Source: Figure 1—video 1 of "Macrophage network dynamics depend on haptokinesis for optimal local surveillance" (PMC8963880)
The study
The authors film populations of mouse macrophages in 3D gels and in mouse tissues, and test how the shape and motility of single cells, actomyosin contraction and integrin adhesion receptors bear on how a macrophage population surveys its surroundings.

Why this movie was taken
It introduces the in vitro platform, built because intravital imaging of macrophages is often limited to a few hours. Primary bone marrow-derived macrophages (BMDMs) from wild-type mice are embedded in matrigel (40% in the methods, with the growth factor M-CSF), with no inhibitor and no imposed chemoattractant gradient. Single panel, phase contrast (Incucyte S3, 20× objective), greyscale, no fluorescent marker. The gel was spun before setting to bring cells into one focal plane; the system autofocuses, and cells can move vertically out of that plane. The label reads "Time lapse 20 hours"; the methods give one image every 15 min. No running clock or scale bar is visible in the frames supplied.

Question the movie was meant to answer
How do untreated wild-type macrophages behave in a 3D matrix over 20 h, in shape and in position?

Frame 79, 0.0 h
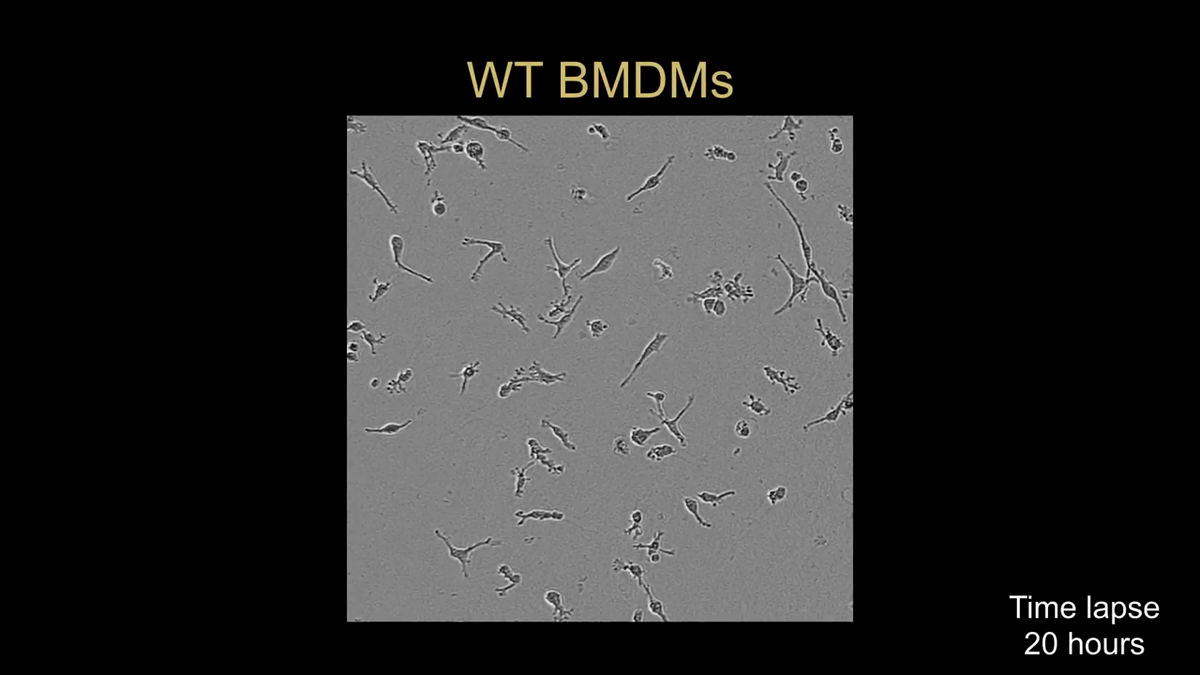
The macrophages here, grown from mouse bone marrow, sit in matrigel, a basement-membrane gel rich in laminin and collagen IV, with M-CSF to support their survival and motility. In other work, macrophages in such dense gels elongate, form podosomes and move in a slow, mesenchymal way that depends on matrix degradation (PMC6167950). That mode is described as integrin-dependent but independent of the myosin activator ROCK (PMC5936769), so how far myosin II is needed to pull in the rear is an open point. With no inhibitor or imposed gradient, this movie asks what the cells do unprompted: whether they migrate, or hold position and sample their surroundings with protrusions.

The population is already polarised and mixed in shape, so these cells have engaged the gel before filming began. Some are spindles with one or two long processes, others have three or more arms, and many are compact with short, knobbly protrusions; a few are round. The knobbly protrusions could be blebs or short actin-rich pseudopods, which phase contrast cannot separate, and the round cells might be unspread, dividing or dying. Most cells stand apart, though several touch or cluster, including long cells whose processes cross near one edge. Whether the shapes are stable types or passing phases, and whether elongated cells are travelling, one frame cannot tell.

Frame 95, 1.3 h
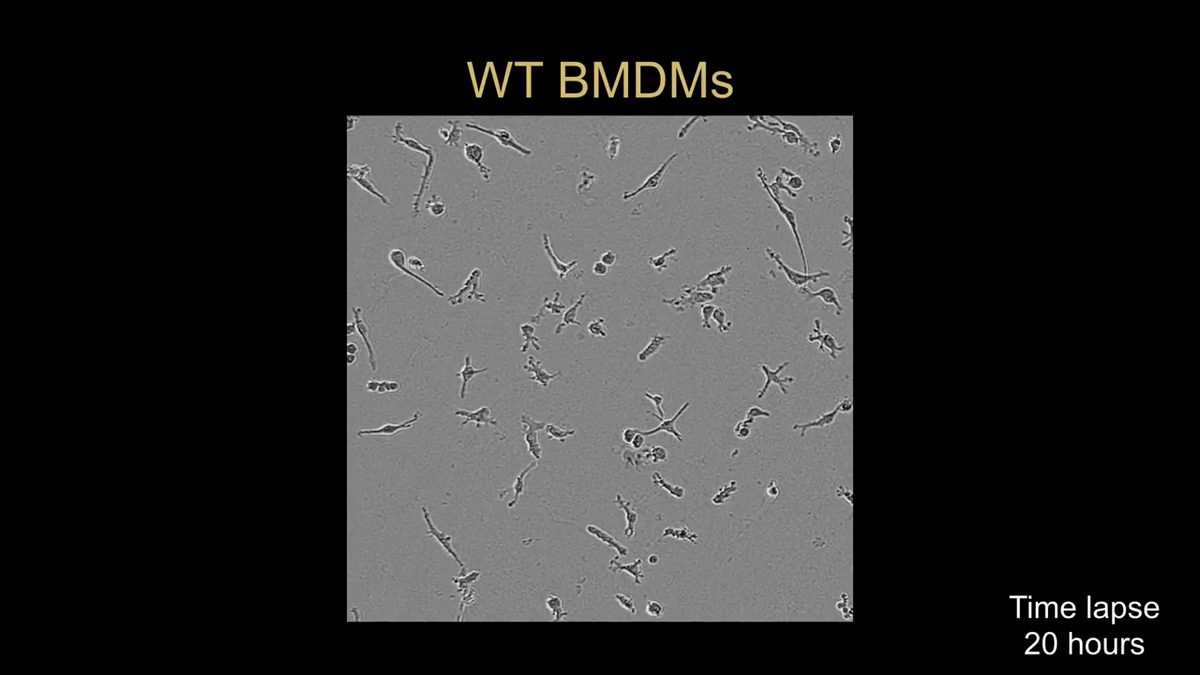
The macrophages remodel their protrusions much faster than they change position, so many of the shapes seen at the start are passing phases rather than fixed types. The first image is held on screen, so these changes span only three 15-min steps. One central spindle shortens, lengthens again and then contracts to a stub, while a compact, knobbly cell opens into a star with a few distinct arms and a three-armed cell becomes a single spindle. Arms probably lengthen by actin polymerisation and integrin grip, then retract when adhesions release and myosin II pulls. Several cells shift by about a body length, but others, including a spindle and a long-tailed cell, stay nearly in place, so elongation alone does not mean travel.

The population is also dividing: a spindle and an irregular compact cell each retract into a smooth sphere by 0.9 h, and a pair of smaller round cells replaces each by 1.1 h. This fits mitotic rounding, with M-CSF, a known macrophage mitogen, probably sustaining proliferation. At least some round cells are therefore dividing rather than dying.

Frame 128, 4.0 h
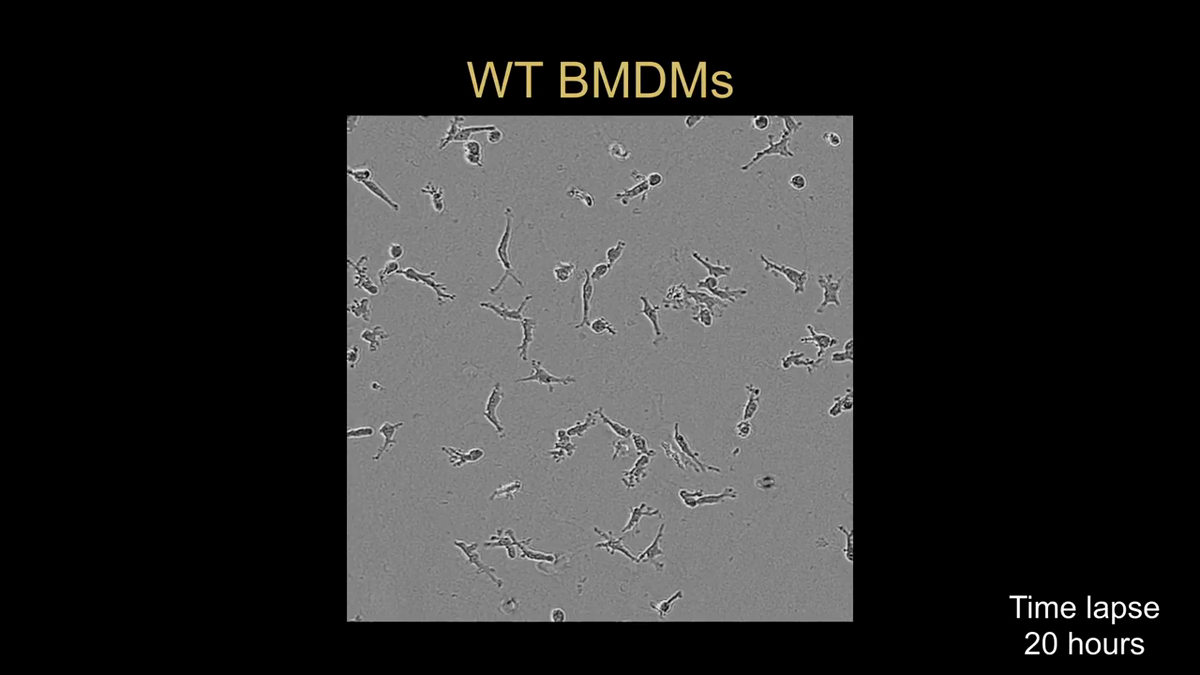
The macrophages keep probing through shape change, mostly with modest net travel. A four-armed cell becomes compact and knobbly, then a spindle by 3.1 h, yet stays within about a body length. A knobbly cell turns into a long spindle by 1.8 h and advances only slightly over the next two hours. Arms probably share limited actomyosin and adhesion components, so letting one dominate could produce a spindle without committing the cell to migration.

Division continues: the long-tailed cell's swollen body gives way to a round pair by 1.8 h, and a swollen cell in the upper-left group rounds by about 3 h and is a pair by 3.7 h. Daughters respread at different speeds. The upper central pair stays round for more than two hours before one elongates, whereas the lower central pair already has short arms by 1.5–2.0 h, though crowding blurs who is who. They probably need to rebuild adhesions and protrusive polarity before gripping the gel again. Roundness therefore also marks post-division cells, but one isolated sphere in the upper right persists throughout, longer than mitosis usually lasts, and may be unspread or unhealthy.

A cluster repeatedly rearranges, loosening around 3.1 h and closing again by 4.0 h, which suggests transient contacts rather than stable adhesion.

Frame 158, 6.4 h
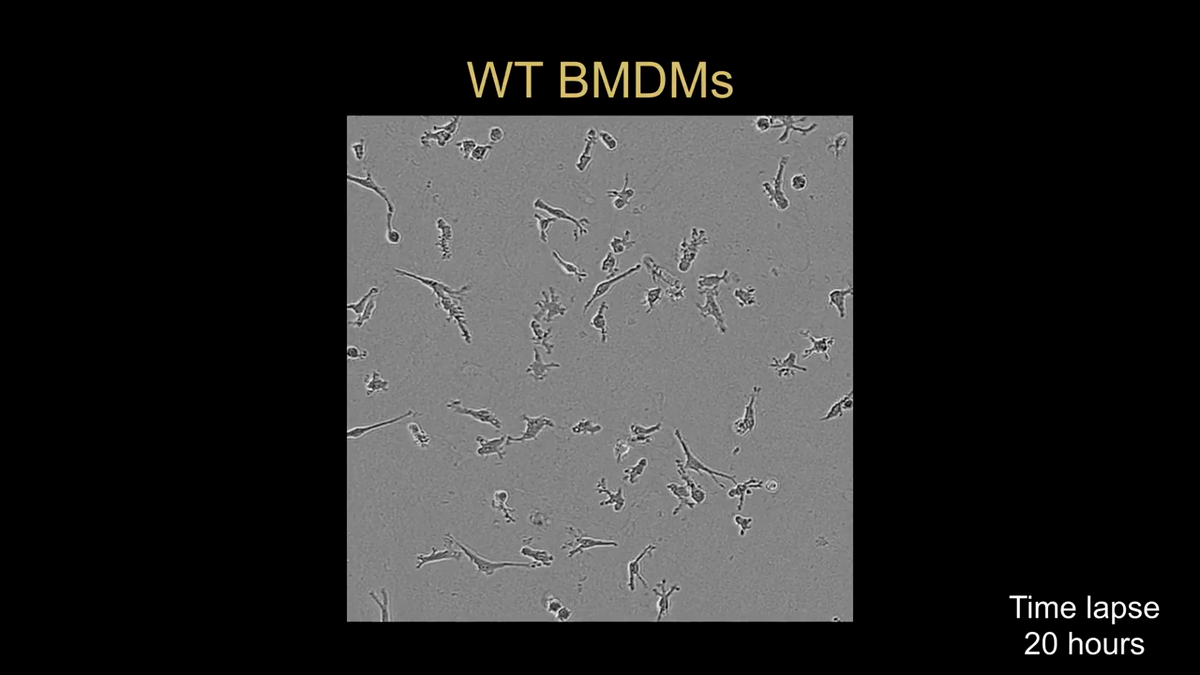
Some macrophages now turn elongation into travel, while others stretch without going anywhere. A cell that touches a star-shaped neighbour at 4.4 h extends into a very long spindle by 5.2 h. It appears to shorten toward its leading end by 5.6 h, finishing about two body lengths from its 4.0 h position. Front grip followed by adhesion release and myosin-driven rear retraction would produce this inchworm-like step, though the frame spacing leaves its identity slightly uncertain. Another spindle sends out a long arm at 4.8 h, branches at 5.2 h and re-elongates by 6.0 h almost in place. Its opposing arms probably pull without one end letting go.

The cluster breaks apart by 4.8 h, regathers at 5.6–6.0 h and loosens again, strengthening the case for transient contacts. A round cell at the field's edge gives way to a round pair by 5.6 h, consistent with another division. The isolated sphere still neither divides nor spreads.

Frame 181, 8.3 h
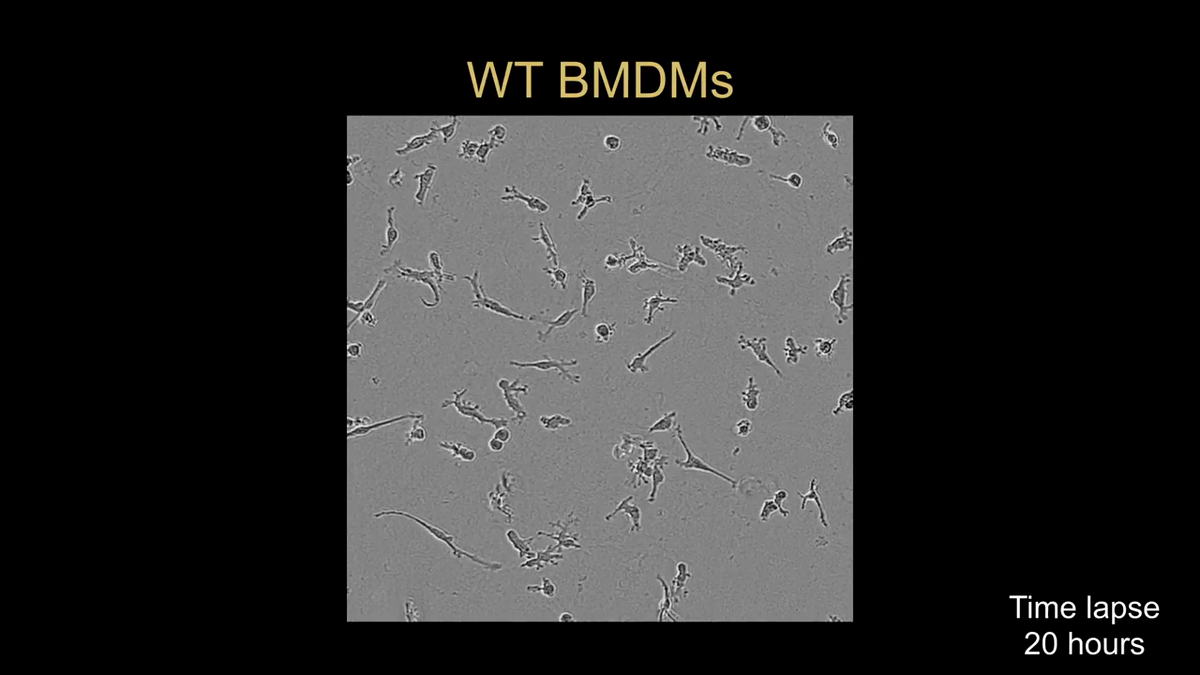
The macrophages hold and drop their grip on very different timescales. One spindle keeps its length and position throughout, even when a neighbour touches its tip at 7.3 h and withdraws by 7.6 h, so both ends are probably firmly anchored. Another very long spindle has collapsed by 7.0 h, while a compact cell nearby stretches between 7.3 and 7.9 h into one of the field's longest. Extension and release therefore run on different schedules in each cell, with no sign of a shared direction.

The upper cluster tightens until 7.3 h and then loosens, while another forms beside the anchored spindle, so gathering is local and reversible.

Proliferation continues: a compact cell rounds by 7.9 h and becomes a round pair by 8.3 h. The daughters at the field's edge have separated, one with protrusions and one still round, so respreading is not synchronised. A long-round cell finally extends a thin process, showing that persistent roundness need not mean death.

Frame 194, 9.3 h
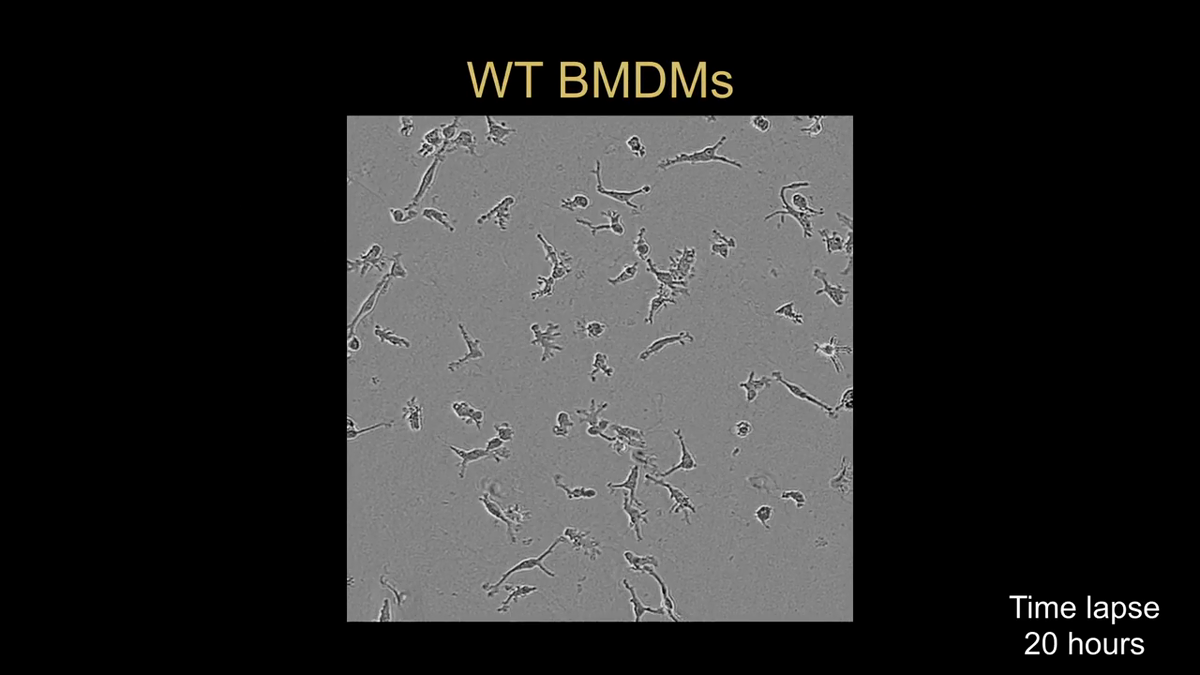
The macrophages now show that firm anchorage is also temporary. The spindle I described as anchored at both ends keeps its length until 9.0 h, turns three-armed and shorter by 9.1 h, and is compact with one long arm at 9.3 h, drawn toward its end near the cluster. Adhesions at the opposite end probably failed or were disassembled, letting stored myosin tension shorten the cell. The field's longest spindle collapses faster still, between 8.4 and 8.6 h, apparently toward one end.

The isolated upper-right sphere, round since the start apart from its thin processes, opens at last: it is irregular and elongated by 8.6 h and a short spindle by 8.8 h, then lies compact but intact inside a star-shaped neighbour's curved arm by 9.3 h. It was therefore a viable, slow-spreading cell, and my suggestion that it was unhealthy looks wrong.

One round cell with short spikes near the right edge carries many fine, radiating processes without moving. It may be exploring in all directions rather than polarising, or drawing in while tethers to the matrix remain.

A neighbour presses against a small round cell from 8.4 to 9.1 h, elongates, then is gone from it by 9.3 h. The round cell remains unmoved and uneaten, so this was probably contact sampling without phagocytosis.

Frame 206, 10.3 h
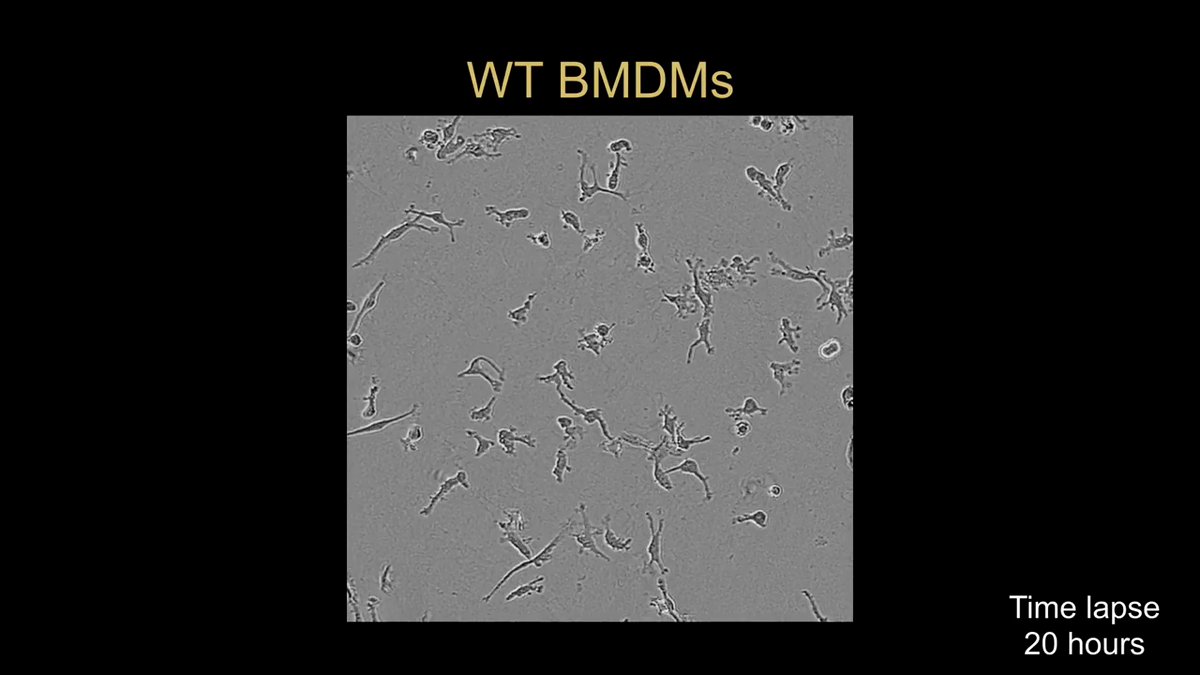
The macrophages keep exchanging shapes and contacts, but the clearest event is a cell preparing to divide. The right-edge cell with radiating processes keeps its place, loses its processes by 10.1 h as a bright smooth sphere, and is a two-lobed oval by 10.3 h. That fits mitotic rounding followed by early cytokinesis, for which other cells dismantle adhesions, raise cortical tension and pinch with an actomyosin ring. The processes had stood for well over an hour and were gone once the sphere was smooth. In other cells, retraction fibres form during rounding and persist through mitosis (PMC7614879), so these may have been protrusions withdrawn at mitotic entry, although fibres too fine for phase contrast could remain.

The long spindle reaching from the upper-left cluster holds until 10.1 h, then is gone by 10.3 h, another abrupt end to long-held grip, though its retreat direction is unclear. The central cluster compacts by 9.6 h, stretches by 9.8 h and opens out by 10.3 h.

A stationary round cell is touched by a neighbour from 9.8 h yet remains intact, again suggesting contact without engulfment.

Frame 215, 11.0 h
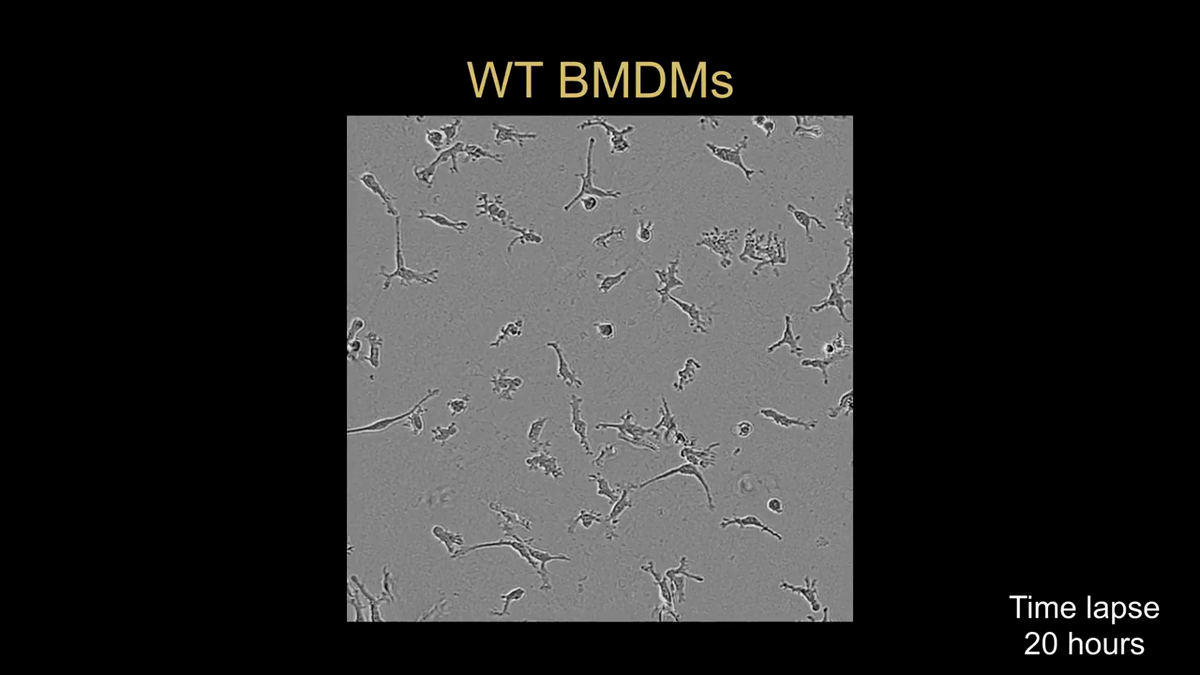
The macrophages let elongation come from protrusion at one end while the other holds. Below the central cluster, an arched cell, apparently the same one that held its spindle shape until 9.0 h, keeps its right leg planted while its left arm, freed as a neighbour withdraws, lengthens by about a body length by 11.0 h. Actin polymerisation probably drives the arm, with adhesions in the leg resisting myosin-driven retraction, so the cell enlarges its reach without moving its body.

Contacts keep turning over. The chain leading into the central cluster breaks by 10.5 h. In the upper-right cluster, a long cell appears to shorten toward its neighbours, and by 11.0 h two frilled, many-armed bodies lie side by side.

The round cell touched since 9.8 h stays intact, while its partner apparently becomes a spindle and leaves by 10.8 h, again favouring contact without engulfment. The dividing right-edge cell gives way to small round bodies beside a spread neighbour, probably daughters, though crowding leaves completion uncertain.

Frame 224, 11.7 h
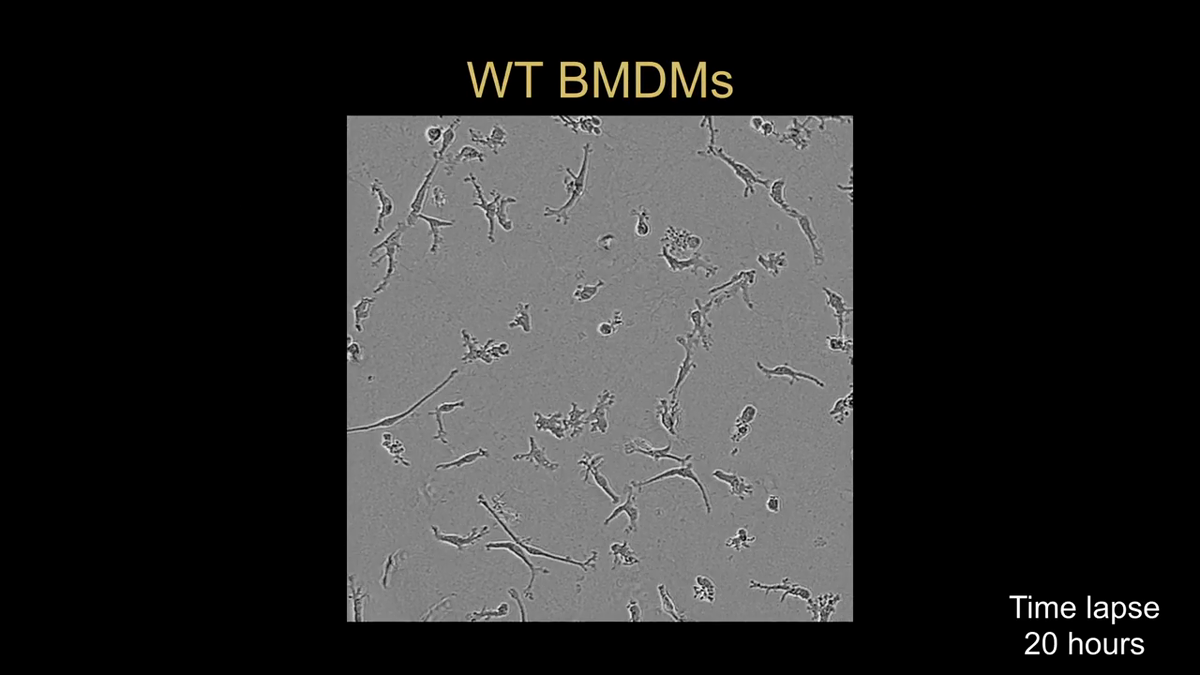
The macrophages now meet end to end, turning clusters into loose chains. The frilled upper-right pair opens into broad arms by 11.3 h, and by 11.5 h one cell sends a thin, veil-like protrusion toward the centre, where a string of elongated cells lies below it. At 11.7 h another row of three has formed near the upper-right edge. Protrusions probably meet by chance and pause, though cells could also be sharing tracks of matrix that earlier cells aligned or degraded, which phase contrast cannot resolve.

Reach still comes from one-ended extension: the long spindle at the left edge steadily advances its free tip, and the arched cell keeps the span it gained.

Near the top, a three-armed cell becomes a spindle while touching a small round body. The body is gone by 11.7 h and the spindle is thicker midway. This could be phagocytosis, unlike the earlier harmless contacts, but respreading or leaving the focal plane would look similar.

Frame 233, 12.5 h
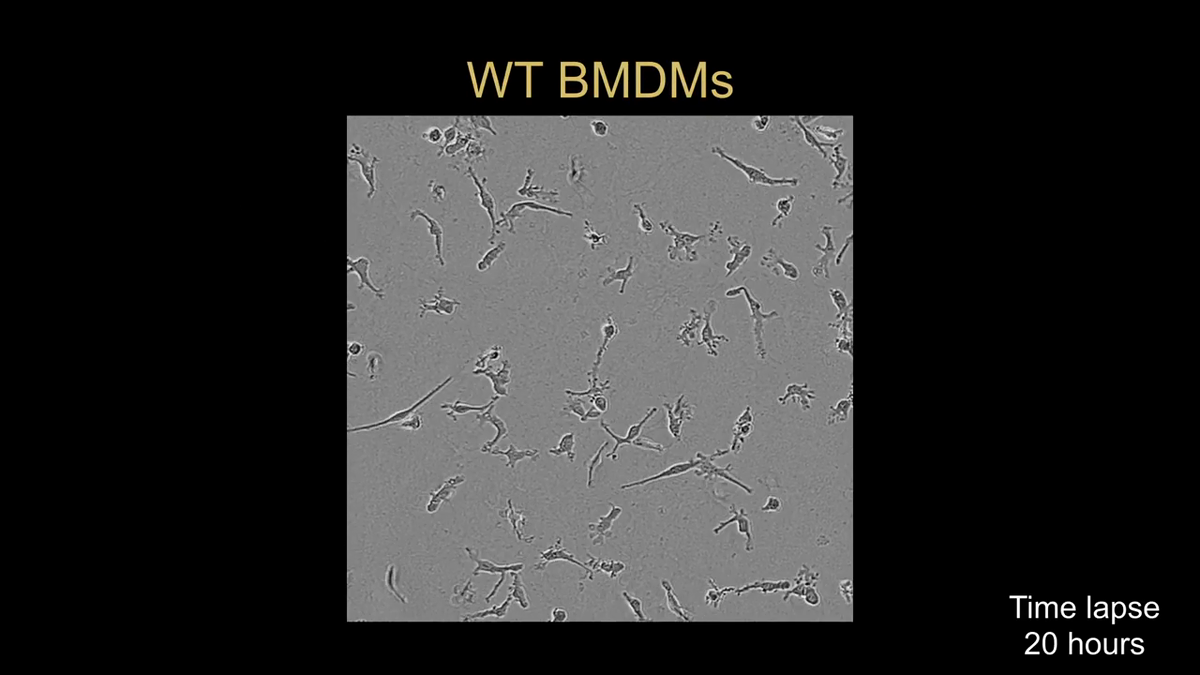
The macrophages dismantle their chains within the hour, so end-to-end contact looks like a pause rather than lasting attachment. The upper-right row separates by 12.0 h; the central string lasts until 12.3 h, then its lower spindle is gone at 12.5 h, leaving two compact many-armed cells beside a bent one. Grip turns over too: the arched cell's planted leg has let go by 12.0 h, while the left-edge spindle stops advancing and simply holds.

My suggestion of phagocytosis near the top now looks weaker. The small body reappears where the spindle had been thickest, at the tip of an arm by 12.0 h, and stays behind out of focus as the macrophage withdraws. The cell probably just overlapped it.

A knobbly cell opens into broad arms by 12.5 h, arguing against apoptotic blebbing. The much-touched round cell is now joined by a long process to the group below, though which cell extended it is unclear.

